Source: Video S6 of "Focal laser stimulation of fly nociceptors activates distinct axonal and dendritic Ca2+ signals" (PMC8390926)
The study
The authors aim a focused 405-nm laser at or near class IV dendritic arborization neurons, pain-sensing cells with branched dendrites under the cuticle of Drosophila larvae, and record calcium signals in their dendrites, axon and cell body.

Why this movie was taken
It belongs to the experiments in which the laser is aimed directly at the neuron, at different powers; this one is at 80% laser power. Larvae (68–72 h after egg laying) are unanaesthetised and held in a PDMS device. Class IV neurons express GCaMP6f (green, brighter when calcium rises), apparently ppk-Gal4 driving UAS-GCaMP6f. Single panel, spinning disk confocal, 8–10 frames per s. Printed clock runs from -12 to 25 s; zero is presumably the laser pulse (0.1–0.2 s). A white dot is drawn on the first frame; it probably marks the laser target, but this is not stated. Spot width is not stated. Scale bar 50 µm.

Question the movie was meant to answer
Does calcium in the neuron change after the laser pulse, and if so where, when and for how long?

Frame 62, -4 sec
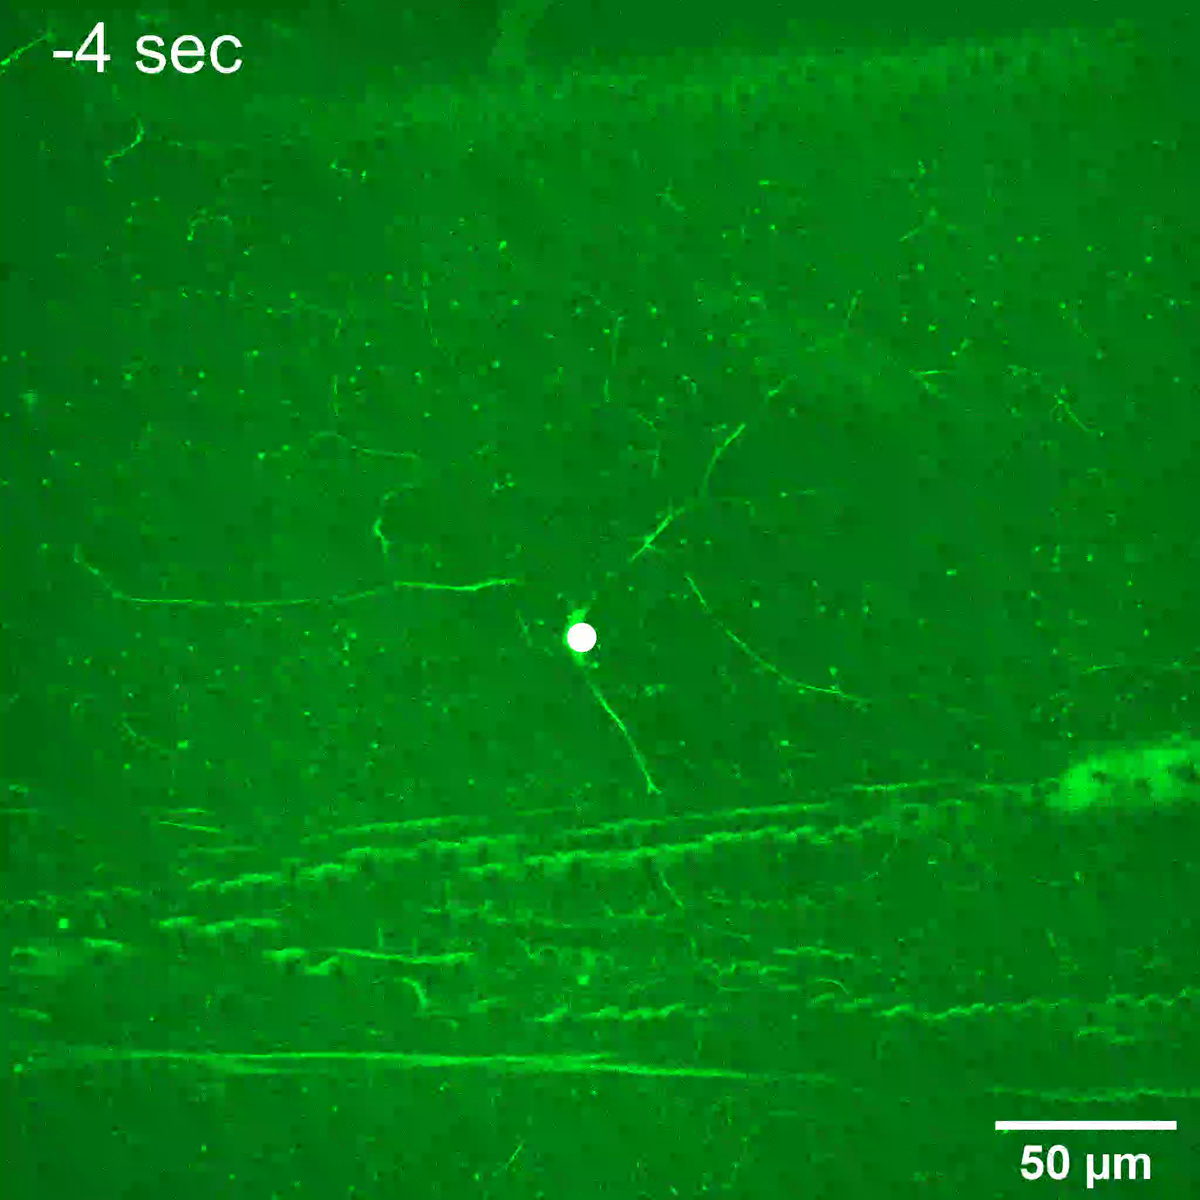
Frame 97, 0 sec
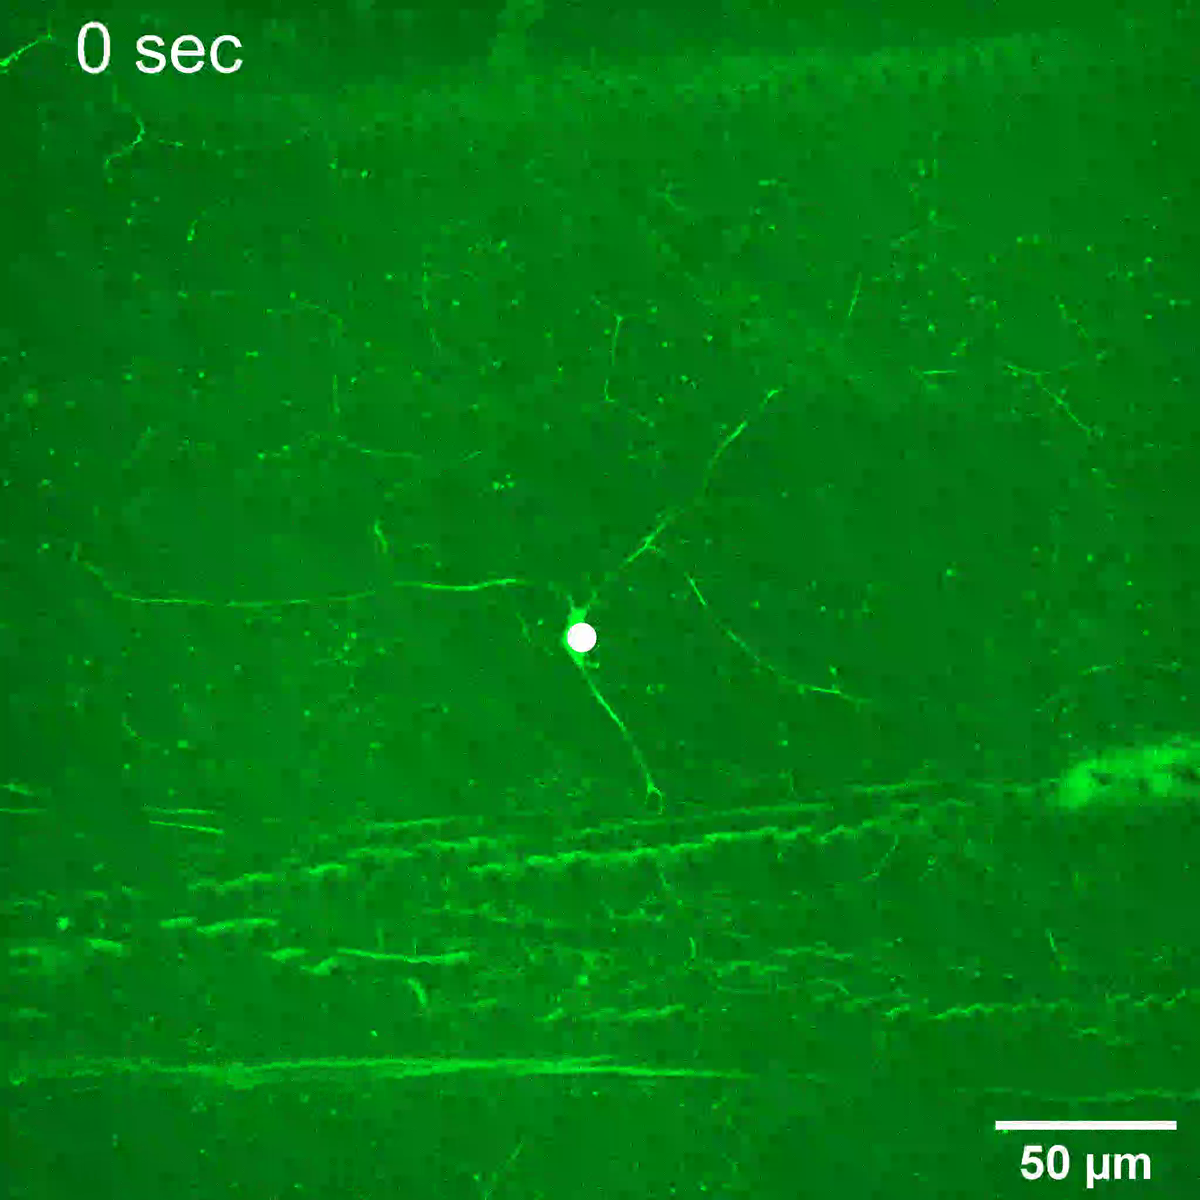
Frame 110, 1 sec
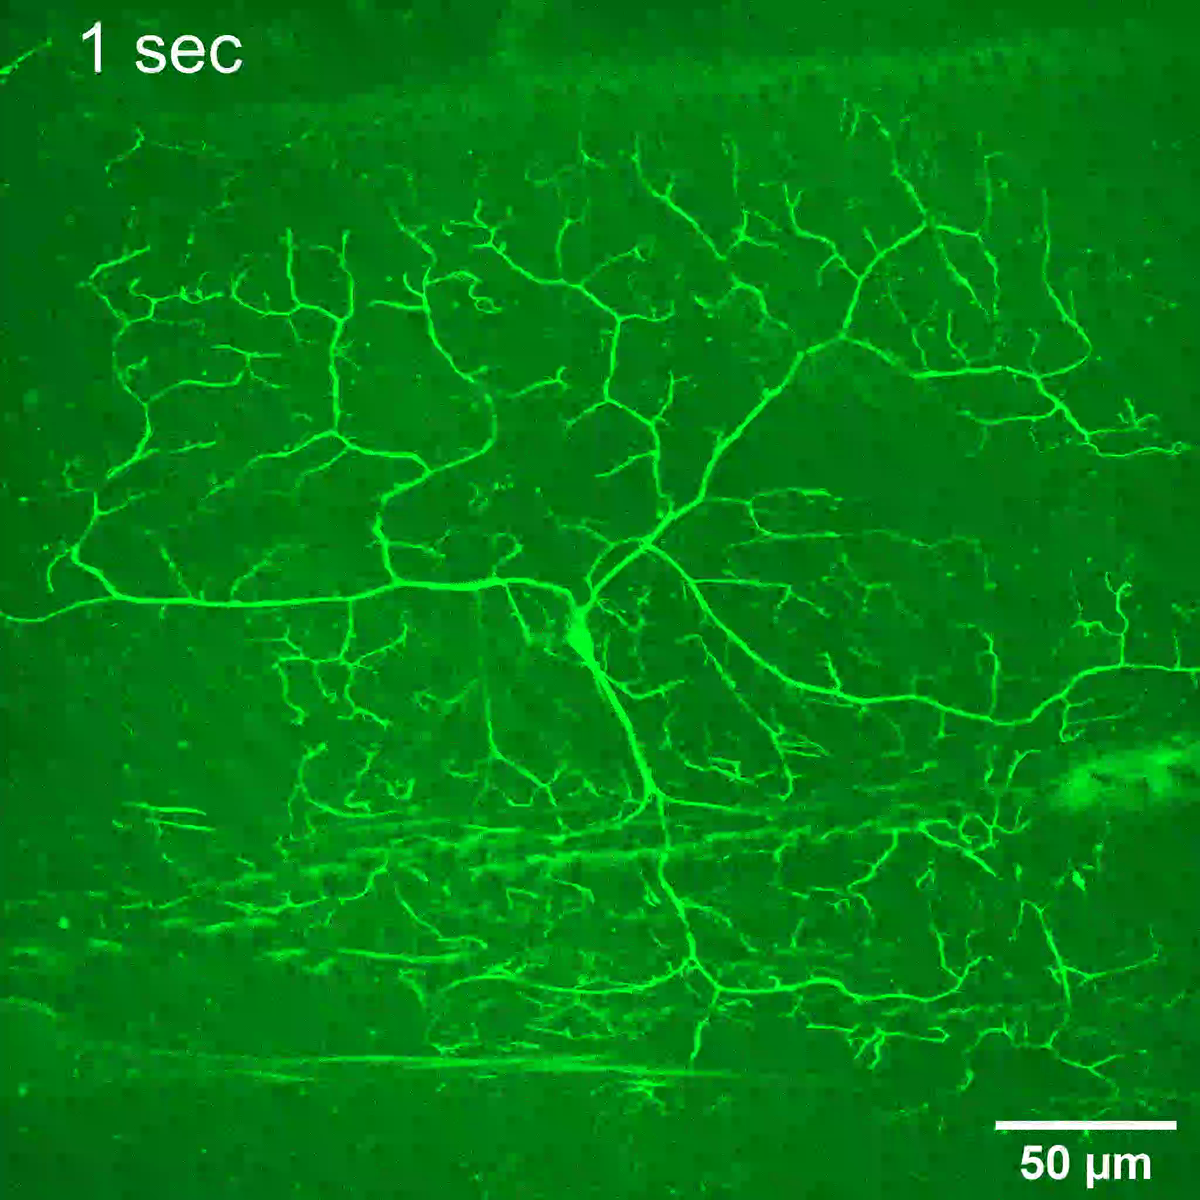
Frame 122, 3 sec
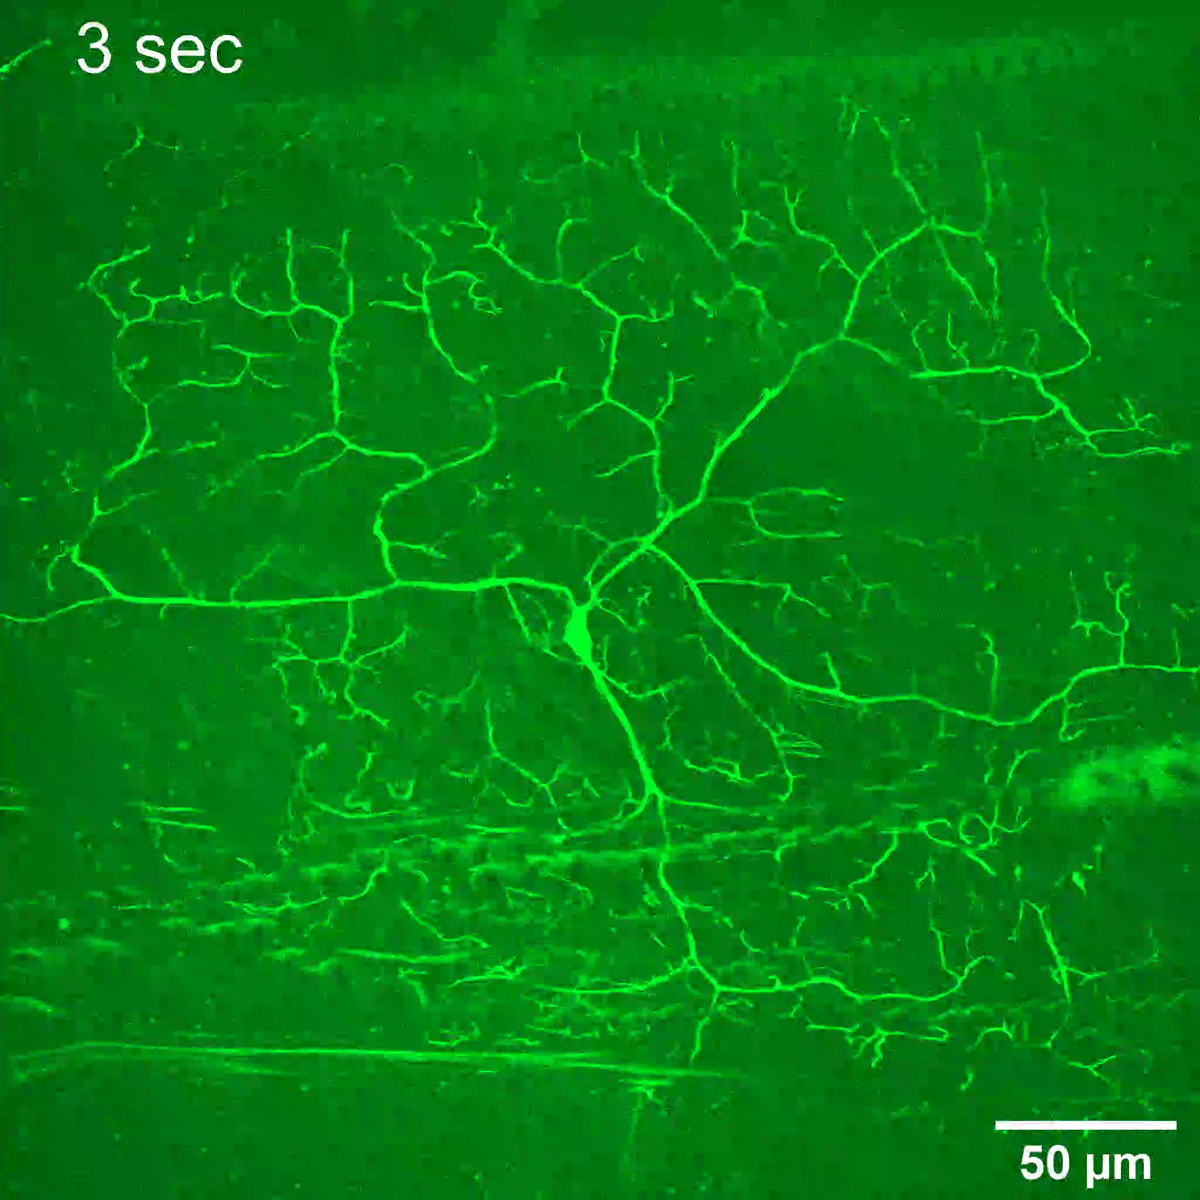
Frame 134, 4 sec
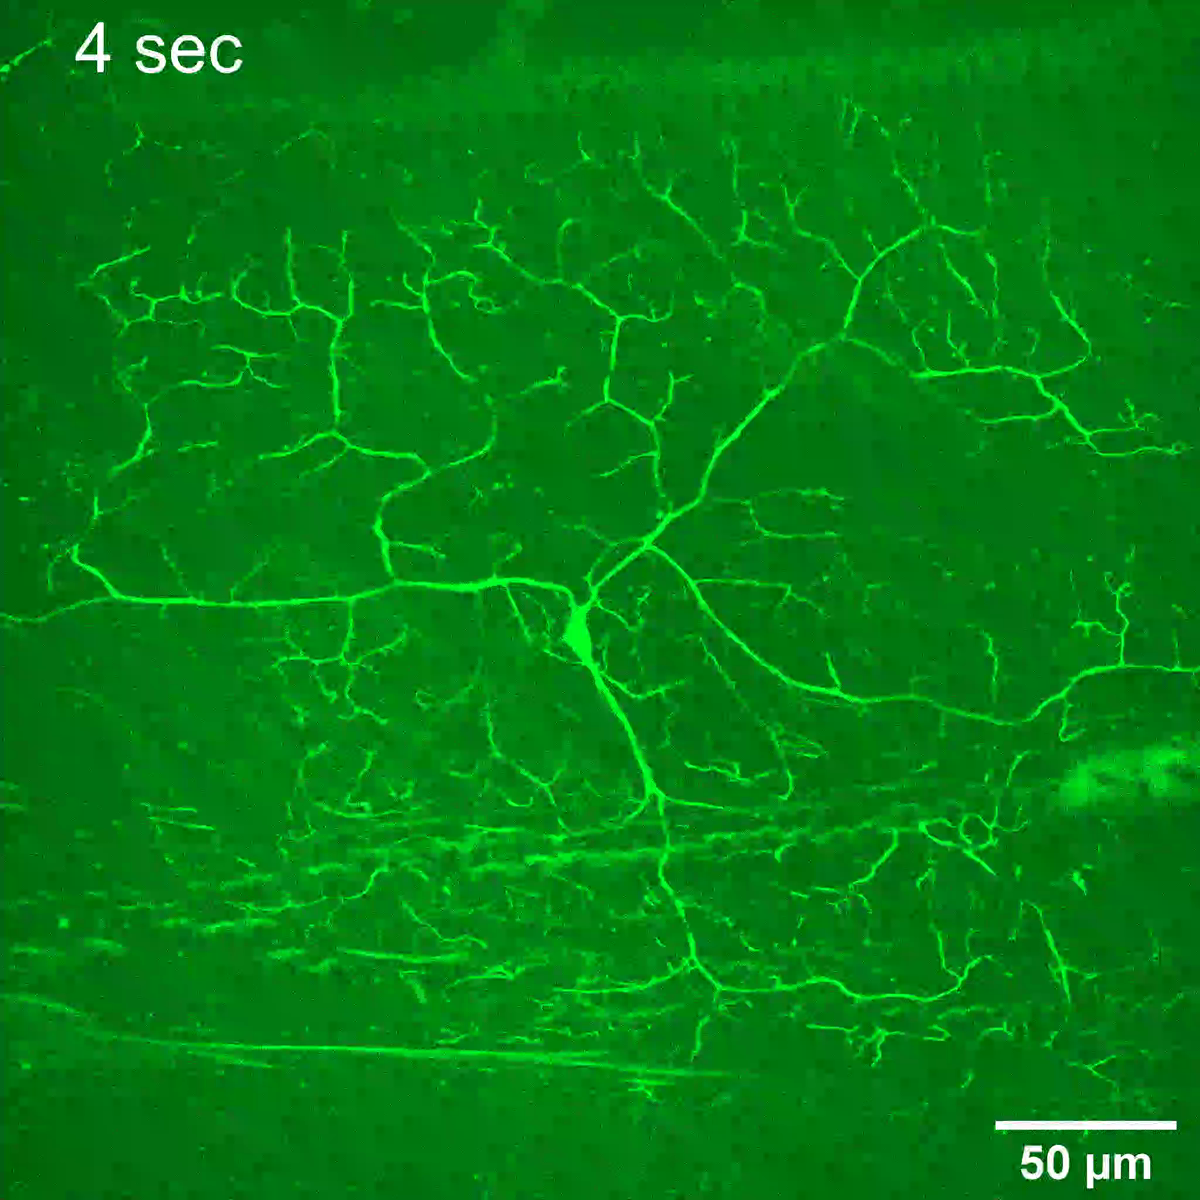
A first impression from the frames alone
The whole arbor raises calcium almost together, with no resolved front from the targeted soma. Seen: at clock 0 s before the flash only a few thick dendrites can be traced. Soon after it (frame 104) broken but recognisable branches on every side of the soma are brighter, including remote terminals, and by 1 s even fine twigs stand out. The notes place the first rise about 0.1 s after the flash. Established: diffusing calcium cannot cover such distances in that time, and heating the soma has been reported to evoke arbor-wide dendritic calcium needing L-type channels (PMC4786431, cited in the notes). Inference: a back-propagating electrical signal opens calcium channels locally, even in terminals. This would make a local injury or heat stimulus a cell-wide event. Direct excitation of the whole arbor by scattered light is an alternative.

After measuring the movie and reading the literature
A laser-hit pain neuron lights up all over
When a laser pulse hits a fly pain neuron, calcium rises in its near and far branches within about one or two video frames of each other, too fast for calcium to have diffused there; the source paper already reports and plots this.

A class IV nociceptor struck by the laser raises calcium in its near and far dendrites almost together. What is seen is the timing; the cause is not tested in any of these movies.

In this movie (S6) the flash fills frame 101 only. In the next frame all nine distance bins have reached 0.18-0.27 of their final rise (0.18 at 20-40 µm, 0.20 at 160-200 µm), while displaced positions do not rise and no skeleton pixels are saturated. Compression softens these frames, so timing from this file is firm only to about 0.3 s. The targeted soma is dim at frame 102 and recovers, probably bleaching.

The arbor-wide rise appears in 4 of 4 other movies with dendritic responses, but a rise in the very first frame occurs in S6 only; the rest start at frames 103-105. Distance could be measured in three movies, and in all three the bins rise mainly in the same frame. Against perfect simultaneity, the farthest pixels lag slightly in S6 and S5. In S4 the axon leads the dendrites by at least a frame, so the claim covers dendrites, not the whole cell.

The key control is S3, the same field as S4 with the beam off the dendrite. After registration (r=0.87), the S4 arbor skeleton changes by at most 2 grey levels at frame 110, against 64-77 in S4, while the S3 axon is detected at +27. In S1 and S2, 5 of 6 usable neighbours stay flat during frames 102-104 while the target brightens; one is slightly brighter, and later frames are spoiled by movement. Direct excitation by scattered light is therefore unlikely, not excluded.

Calcium diffusion is too slow. Voltage spread with local entry through calcium channels fits best: Ca-alpha1D RNAi about halves the response, though half remains. 'Back-propagating' is not supported: the axon can respond without the dendrites, the authors conclude dendrites are not electrically excitable and favour electrotonic spread, and the comparable heat response is TTX-insensitive.

The paper states simultaneity within the 100-ms frame time, derives >2 mm/s and plots it in Fig. 5C, whose legend cites this movie. Terada et al. (PMC4786431) earlier reported simultaneous proximal and distal rises after soma heating. Only the full-arbor measurement is added here, and it agrees. The finding is real but already in the source paper.

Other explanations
1. Scattered light or heat excites every branch directly (about 10%). For: flash floods the frame. Against: S3 shows no arbor response to a nearby pulse (1 of 1). Neighbours: during frames 102-104, 5 of 6 usable neighbours in S1/S2 do not brighten (bright-area ratio 0.89-1.04) while targets reach 1.38 and 1.43. Against that reading: 1 of 6 (S1 'up') is 1.12-1.15, its window adjoins the target arbor; after frame 104 several neighbour windows rise (S2 1.07-1.09; S1 'upR' 1.23, 'up' 1.79), with movement and poor registration, so late neighbour activation is not excluded. A seventh neighbour (S2 left) shifted too far to use. S6 itself has no usable neighbour test. 
2. Calcium diffusion or a regenerative wave from the hit site (about 4%). Against: no front at >140 µm within one or two frames; paper gives >2 mm/s. For: small distal lag above.
3. Codec/display artefact creating simultaneity (about 3%). For: softened frames, possible borrowing from later frames; S4 bins near the spot go negative (-13) at frame 102. Against: S3 processed alike shows no arbor; clean key frames 110 and 122 show the response.
4. Focus or motion (about 3%). Against: skeleton stays in register and an off-neuron blob falls (177 to 162 at frame 102, back to 177 at 110).

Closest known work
PMC8390926 (opened; the source): same observation, same movie, same general mechanism; differs in rejecting back-propagation and in using four ROIs rather than the whole arbor. PMC4786431 (opened; Terada 2016): infrared heating of the soma gives a rise 'simultaneously in both proximal and distal dendrites', slower soma, L-type dependent, Kir2.1-blocked, TTX-insensitive; differs in stimulus. PMC11379402 (opened, passages): laser severing of class IV axon or dendrite gives calcium rise needing L- and T-type channels, proposed as global influx; differs in slow imaging. Left as new: only the full-arbor distance measurement, which agrees with the paper.

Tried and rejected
- Distance gradient as a travelling front: inner bins do not lead at frame 102 in S6; residual lag at most one frame.
- Same-skeleton S3 control: first two attempts used a wrong S3-to-S4 alignment (a check missed the axon) and are discarded; the search range was then widened and matched at r=0.87. In a check the S1 part also ran out of memory and was rerun in a check. Two small spots off the axon also rise in S3.
- S5 tree below y=1000, rising with the target (0.59 at frame 104): same cell or neighbour cannot be told; not used.
- S1/S2 neighbours after frame 104: movement, not usable.
- S1/S2 distance maps: not possible with movement.
- Soma dimming as a calcium fall: bleaching simpler, untested.

